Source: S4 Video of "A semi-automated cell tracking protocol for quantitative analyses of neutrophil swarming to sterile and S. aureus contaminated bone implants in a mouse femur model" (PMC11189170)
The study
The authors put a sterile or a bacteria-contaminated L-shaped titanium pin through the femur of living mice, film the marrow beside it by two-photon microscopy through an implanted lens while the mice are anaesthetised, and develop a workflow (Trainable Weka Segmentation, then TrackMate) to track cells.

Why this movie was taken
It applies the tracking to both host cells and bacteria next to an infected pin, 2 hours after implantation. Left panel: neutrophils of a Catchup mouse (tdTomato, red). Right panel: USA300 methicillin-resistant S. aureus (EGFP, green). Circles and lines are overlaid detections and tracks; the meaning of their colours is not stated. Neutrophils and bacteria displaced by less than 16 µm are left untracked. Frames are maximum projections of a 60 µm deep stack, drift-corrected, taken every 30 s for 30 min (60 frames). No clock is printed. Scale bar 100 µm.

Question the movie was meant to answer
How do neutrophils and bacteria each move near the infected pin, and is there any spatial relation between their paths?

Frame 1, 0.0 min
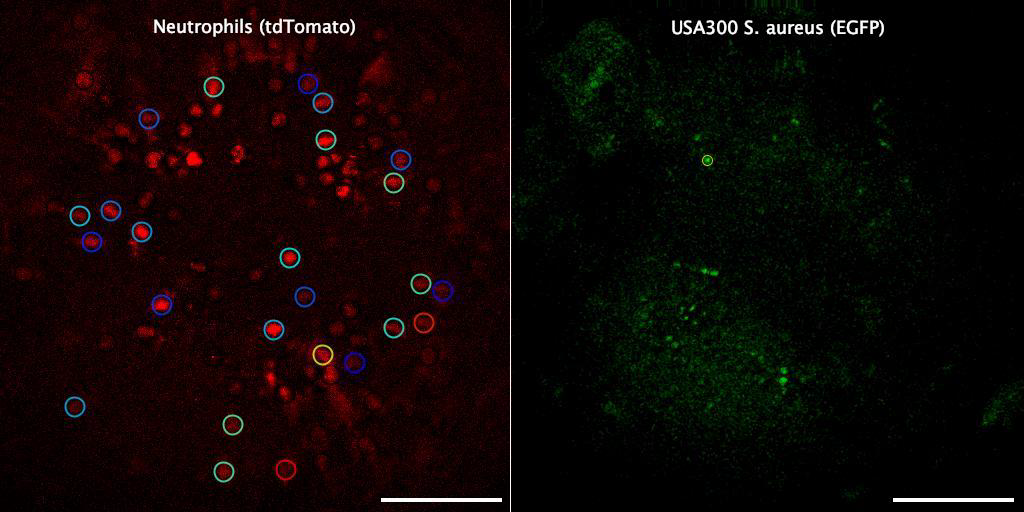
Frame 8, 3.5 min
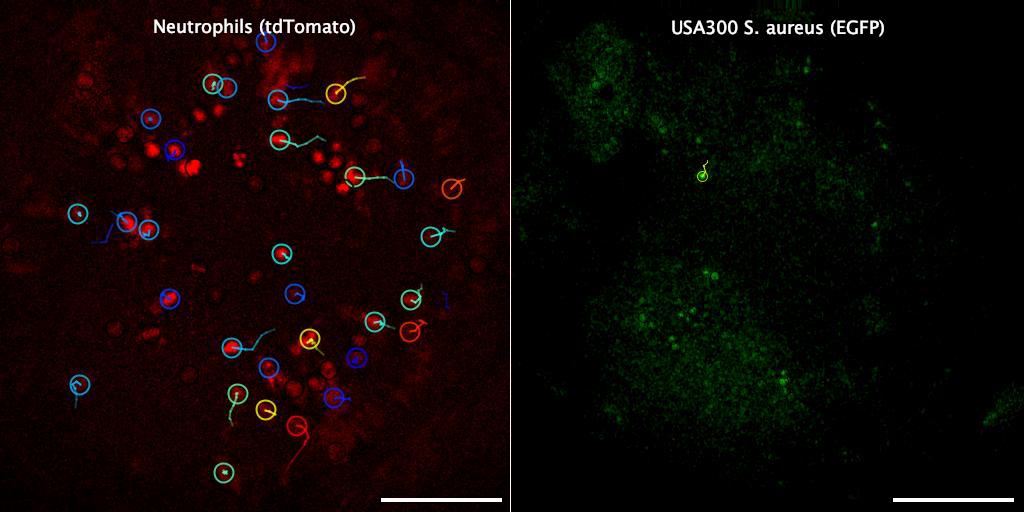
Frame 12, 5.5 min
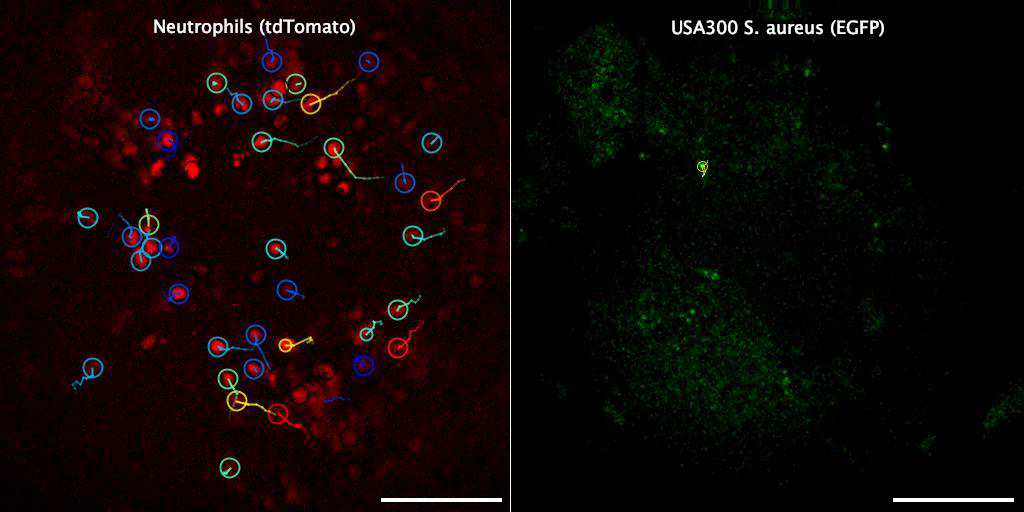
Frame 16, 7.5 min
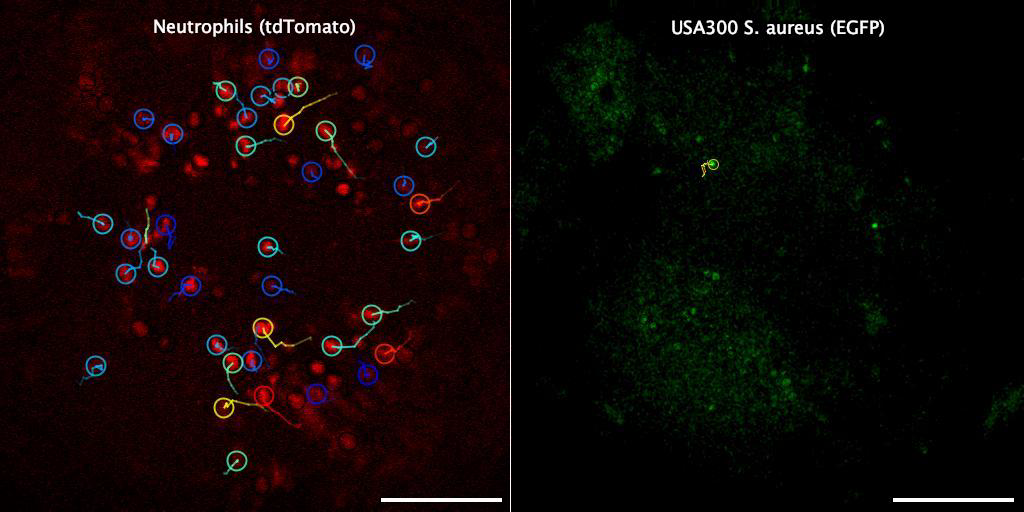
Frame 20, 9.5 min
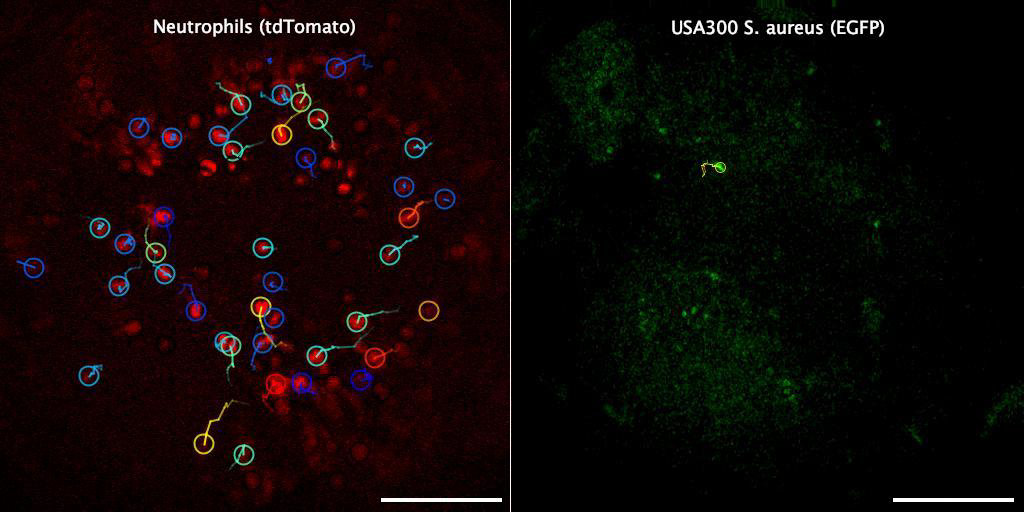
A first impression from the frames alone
Neutrophils move toward the middle of the imaged field from all sides, as also seen beside a sterile pin. Seen: the film opens with neutrophils around an almost empty centre. Tracks from opposing margins run inward and the centre fills, while stationary neighbours argue against tissue drift. The earlier summary notes a similar bias beside a sterile pin. Inference: focusing on the field's middle rather than on bacteria suggests a cue common to both preparations, such as pin or lens injury, a central vessel or cavity, or laser exposure strongest at the optical axis. Lens field curvature with a slow depth shift could add apparent filling. This may be an unrecognised effect of the imaging itself.

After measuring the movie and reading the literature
Neutrophils converge on an off-centre cluster
In one film of living mouse bone marrow beside a bacteria-contaminated pin, 76 of 96 tracked neutrophils moved inward, but they aimed best at a spot about 80 µm from the middle of the picture where a cluster formed late; what attracts them was not tested.

What attracts the cells is not tested by any film here: laser power, delay and field position are not varied, and the pin is not marked. What can be tested is whether they move inward, and to where.

In S4 they do move inward. From the drawn circles I recovered 96 tracks; 76 finished nearer the field centre, by 24 µm on average, with every quadrant contributing. Randomly turned paths, cut at the edge of the lit disc and put through the 16 µm filter, give +1.4 ± 3.6 µm. The tissue did not shrink. Against a simple reading, cells already inside 130 µm at the start were hardly biased (6 of 11 inward), and later interior tracks only moderately (17 of 27).

The middle of the picture is not the best target. A point about 78 µm to the lower left is approached by 86 of 96 tracks, against 76 for the centre. I chose that point from the same tracks, so its advantage of 8.8 µm is inflated, and in the first ten minutes it is poorly located. Yet in the last ten frames the densest neutrophil patch sits within about 10 µm of it. The innermost 40 µm stays nearly empty while the 40-80 µm ring fills, partly helped by rising background. I infer a local swarm.

The first reader suspected the imaging. The inward bias is indeed present in three sterile films (23/28, 11/12, 17/19 tracks), probably not independent mice, and from all four sides only in S1. In the other infected field it is weak at 2 h (32/55), appearing only in the last third, which a cue building up during imaging could also give. It is absent at 4 and 6 h (43/81, 66/125), where cells move together down the field; residual drift there is untested. An optical-axis cue is unlikely for S4, but an off-axis lesion or surgical injury is not excluded. The swarm point overlies a green granular region that could be bacteria, autofluorescence or pin face, so the claim that cells ignore bacteria is also unproven.

The paper calls this swarming and reports speed, displacement and straightness, drawing tracks without asking where they point. It is the only paper I opened; swarming at wound cores is described in the abstract of PMC7372224. I judge S4 a real but ordinary swarm, wrongly attributed to the field centre.

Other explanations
1. Cue from laser or lens at the optical axis (first reader's favoured idea), about 0.1. For: inward in 3/3 sterile films; in the infected 2 h film of S1 the inward rate appears only in the last third (+0.09, +0.20, -2.1 µm/min), as a cue building up during imaging, or a swarm starting, would give. Against: off-centre target in S4; no build-up in S4; absent in infected 4 h and 6 h films. An off-axis laser lesion, or masking by bacteria, is not excluded.
2. Surgical cue, pin tip or lens drilling, about 0.2 (overlaps with swarming). For: sterile films; best points of all seven panels are in the lower half (y +50 to +150 µm), though three infected ones sit on the edge of the search grid. Against: pin position unknown.
3. Drift, zoom or depth shift as source of the S4 tracks, under 0.03. Some apparent filling may still come from it.
4. Selection by lit disc, 16 µm filter or manual editing, about 0.07. For: weak interior cohorts. Against: null +1.4 ± 3.6 µm; two infected films without bias. Manual editing cannot be modelled.
5. Diffusion into an empty centre: not expected to give this net inward movement (inference plus the null).

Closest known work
Nearest paper opened: PMC11189170 (source). Same films, and it already calls the behaviour swarming; left as new is only the measured heading and the off-centre target in S4.
Search abstracts or listings only, not opened: PMC7372224 (neutrophil swarms at a wound core; same kind, different tissue and trigger); PMC8298094 (pioneer neutrophils in zebrafish swarms); PMC5735140 (femur lens method); PMC4565661 (neutrophils and sterile implants, peritoneal); PMC8648768 (commentary whose listing cites Uderhardt 2019 on tissue microlesions, relevant to the laser rival).

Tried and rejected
Rejected: contraction of static tissue, edge and filter selection, field centre as best target. An early linear fit placed the target at (-109,+44) µm; it extrapolates and was replaced by the grid search. First detectors missed dark circles. The static check on red panels of S1 and S3 had too few good blocks (3, 9, 6 and 1 of 36), so residual drift is untested in the infected S1 and S3 fields and nearly so in the sterile ones; S2 was not checked. Laser, lens and pin causes could not be tested.

